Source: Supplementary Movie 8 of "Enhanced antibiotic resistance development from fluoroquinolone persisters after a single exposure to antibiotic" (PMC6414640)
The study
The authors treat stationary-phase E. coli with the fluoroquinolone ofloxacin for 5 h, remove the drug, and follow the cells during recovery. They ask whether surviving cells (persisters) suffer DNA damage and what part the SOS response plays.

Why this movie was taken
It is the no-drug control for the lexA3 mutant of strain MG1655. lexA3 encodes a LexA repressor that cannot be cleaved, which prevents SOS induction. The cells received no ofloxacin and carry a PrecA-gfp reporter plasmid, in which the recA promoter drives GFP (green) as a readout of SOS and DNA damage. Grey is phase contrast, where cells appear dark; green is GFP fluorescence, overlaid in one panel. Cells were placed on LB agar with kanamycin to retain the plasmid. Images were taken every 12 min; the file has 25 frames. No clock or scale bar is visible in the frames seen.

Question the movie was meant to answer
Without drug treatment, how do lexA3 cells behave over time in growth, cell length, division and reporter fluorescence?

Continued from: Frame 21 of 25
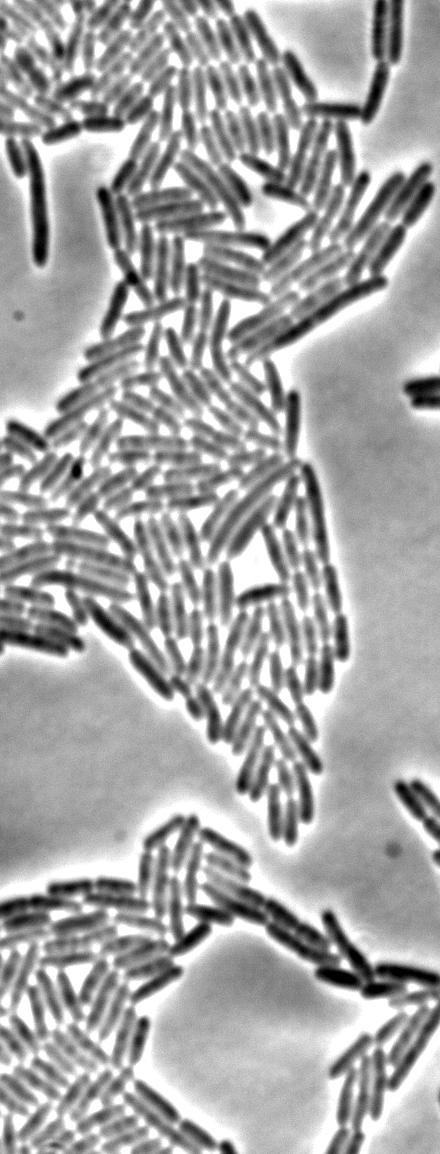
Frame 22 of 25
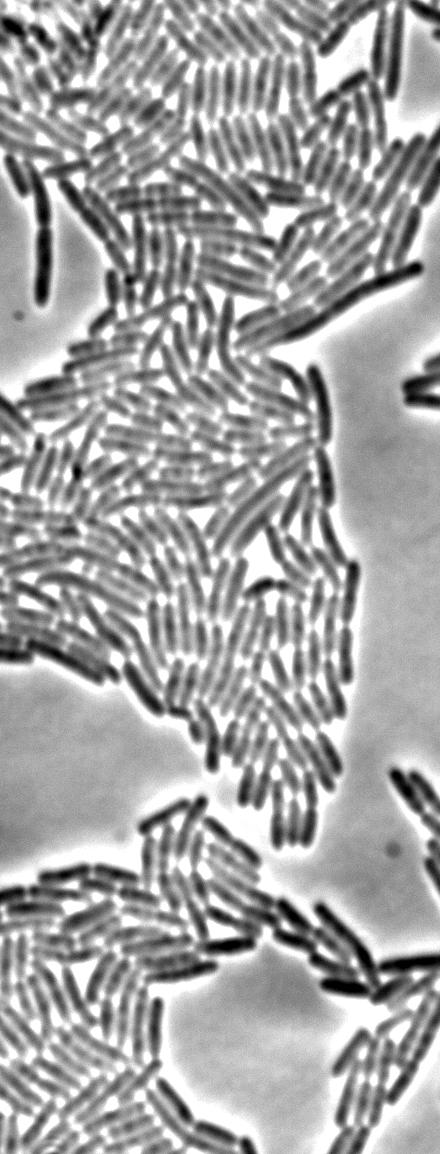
Division reaches one of the last delayed lineages: the narrow dark rod at upper left, which had only been lengthening, now pinches near midcell into two apparent daughters of similar length. As with the curved and solitary rods, its delay ends in septation, not filamentation.

On the lower-left colony's bulge, the outermost rod and at least two upright rods split near midcell. Beneath the nearby rim, two more rods divide. The dark rod at the bulge's base and its neighbour below swing flatter and protrude, probably because growth behind them pushes them toward open agar. The linking dark file also broadens as rods slip alongside one another, which relieves compression between its held ends.

The most crowded part of the sheet, at the upper left, loses its orderly rows: short, dark and overlapping outlines replace flat rods within 12 minutes. Cells there are probably tilting or being squeezed over one another because neighbours leave no sideways room. Elsewhere cells crowd into the small enclosed gaps, while the column's tip again barely advances. The long pale rod and its neighbour stay undivided. PrecA-gfp remains undetectable, so these lexA3 divisions proceed without visible reporter induction.

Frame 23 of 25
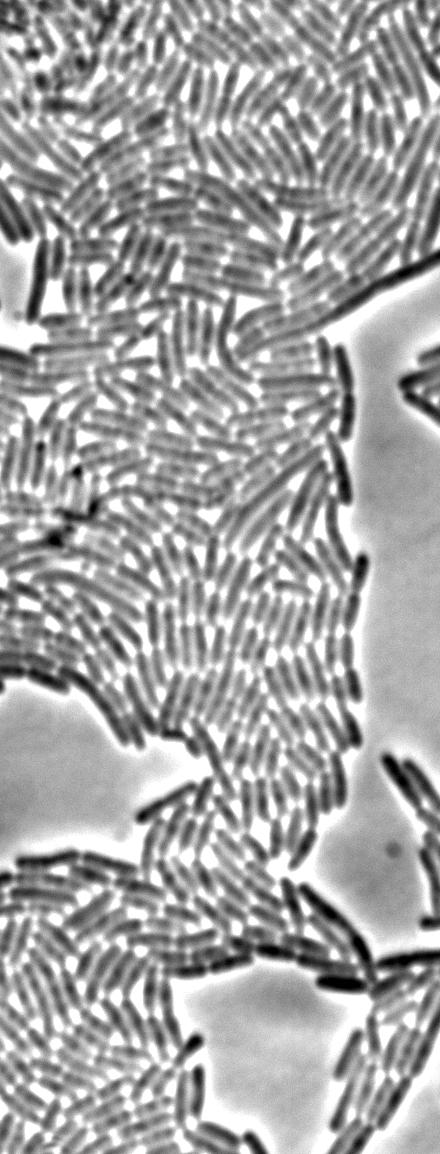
The main sheet and the lower-left colony are now joined, because both kept growing into the strip of agar between them. The column's near side meets the bulge, which has pushed toward it, leaving only a notch beside the tip. Inside the bulge, several long diagonal rods are replaced by shorter ones in extra rows, so division there helped fill the gap. At the tip an outer rod swings aside, probably because growth is now resisted head-on.

The sheet also fills most of the channel around the recently divided narrow rod and closes several interior gaps. The disorder at upper left persists, with compact dark outlines as expected of rods seen partly end-on, and a second dark patch appears inside the left part of the main sheet. Both lie away from open rims, so cells forced out of plane explain them better than debris; in other E. coli microcolonies under agarose, a second layer also starts near the centre, and can start where colonies collide [PMC4208374].

Newly surrounded cells look paler, so phase halo probably contributes to the paling I attributed to cytoplasmic dilution. The long pale rod remains undivided, but no spreading filamentation or PrecA-gfp signal appears.

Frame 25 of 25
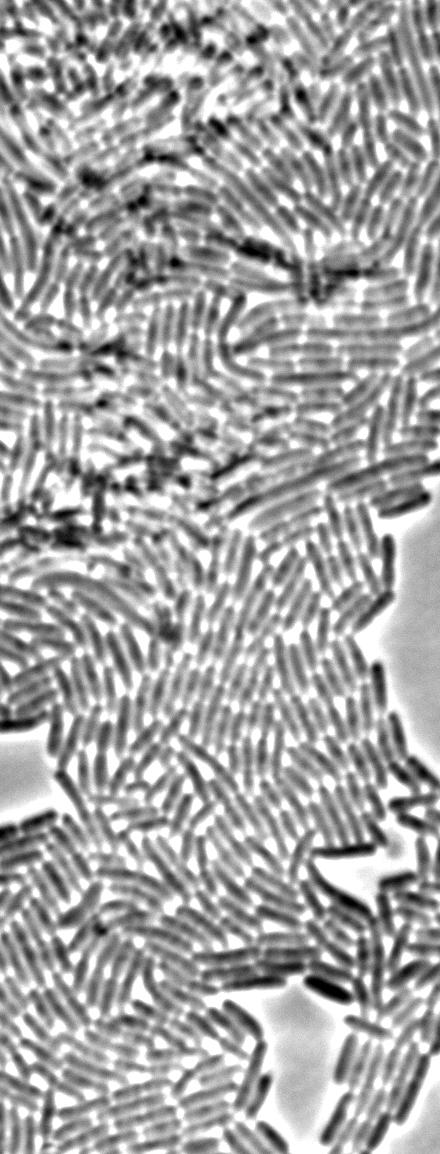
The crowded lexA3 sheet is probably growing upward over a wider area, because interior cells keep elongating where neighbours leave no sideways room. The dark, mottled patches are modest at first, then spread quickly through the packed upper interior, while rows near the open rims stay orderly. This growth of the patches within 24 minutes fits cells tilting or stacking into a second layer.

The right-hand colony meets the sheet at the upper gap, which closes, and the diamond-shaped gap below shrinks to a slit. The long dark rod beside it bends into an S as the colonies squeeze it. It lengthens without a clear septum, so it could be a rare long cell or two cells end to end. The thick dark rod below is tilted but hardly grows.

Most cells remain short rods, so undrugged lexA3 cells sustain growth and division without widespread filamentation. PrecA-gfp stays undetectable, but with LexA uncleavable, a dark reporter cannot exclude DNA damage.

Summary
These undrugged lexA3 cells leave stationary phase, elongate and enter repeated division although their LexA repressor cannot be cleaved. On fresh LB agar, many rods lengthen by 24 min and faster by 60 min, presumably by building side wall as ribosome content recovers. The first rod splits near midcell by 72 min, others by 84 to 96 min, and septation is widespread by 108 min, probably through FtsZ-driven constriction. Lag varies: some rods divide only between about 156 and 252 min, and a few barely grow. Daughters slide alongside one another and push neighbouring files until they buckle, so by 228 min separate colonies are fusing. Rows become disordered in the most crowded corner by 252 min and over much of the upper interior by 288 min, probably as cells tilt or form a second layer. PrecA-gfp starts bright in two places: one cell loses most of it within 24 min and still grows and divides, and a non-growing bent pair fades over about 100 min. One growing cell at the field edge carries a weak, non-rising signal until it is pushed toward the edge by 168 min; nothing is detectable from 180 min. No lineage followed in full induces the reporter, consistent with lasting LexA repression.

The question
Without drug, most lexA3 cells grow and divide repeatedly into short rods. Cells lengthen before the first division (frames 1 to 10), septate near midcell from frame 7 onward, and mostly short rods fill the sheet (frames 20 to 25). I saw no widespread filamentation. One pale rod grows slowly, by about a third between 144 and 240 min, without dividing, and a few other long outlines remain unresolved. The movie answers growth and division clearly, and length only partly, because there is no scale bar and crowding hides outlines. Reporter fluorescence is low or lost throughout, but uncleavable LexA keeps recA repressed, so darkness cannot exclude DNA damage. The paper's untreated wild-type movie likewise shows uneven lag followed by short-rod colonies, so nothing here points to a gross lexA3 growth defect; the two were not compared quantitatively.

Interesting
First, lag varies widely without drug. The compact lower-right cell keeps its length through 168 min while others divide repeatedly, then drifts out of view. It could be dormant or dead. Stationary-phase E. coli placed on fresh LB pads are known to split into immediate, delayed and non-growing cells [PMC8858994]. I am sure of the uneven lag but not of viability; a viability dye, longer imaging and ofloxacin exposure of tracked cells would test whether late waking favours survival.

Second, bright PrecA-gfp occurs despite uncleavable LexA, then disappears. recA reporters have a basal level even under repression, and rare bright cells occur even without RecA, so without SOS [PMC2994835]; plasmid copy variation could add to this. The fast loss is harder to explain: dilution is too slow, and a ruptured envelope does not fit a cell that later divides. Proteolysis, transient leakage or bleaching are guesses, held with low confidence. A constitutive second reporter, a promoterless-gfp control and varied exposure would separate these.

Third, interior cells become disordered while rows near open rims stay orderly, suggesting that compression drives growth out of plane, as shown by confocal imaging of other E. coli microcolonies under agarose [PMC4208374]. I am moderately confident here; confocal z-stacks with a membrane dye, on agar of different stiffness, would test it.

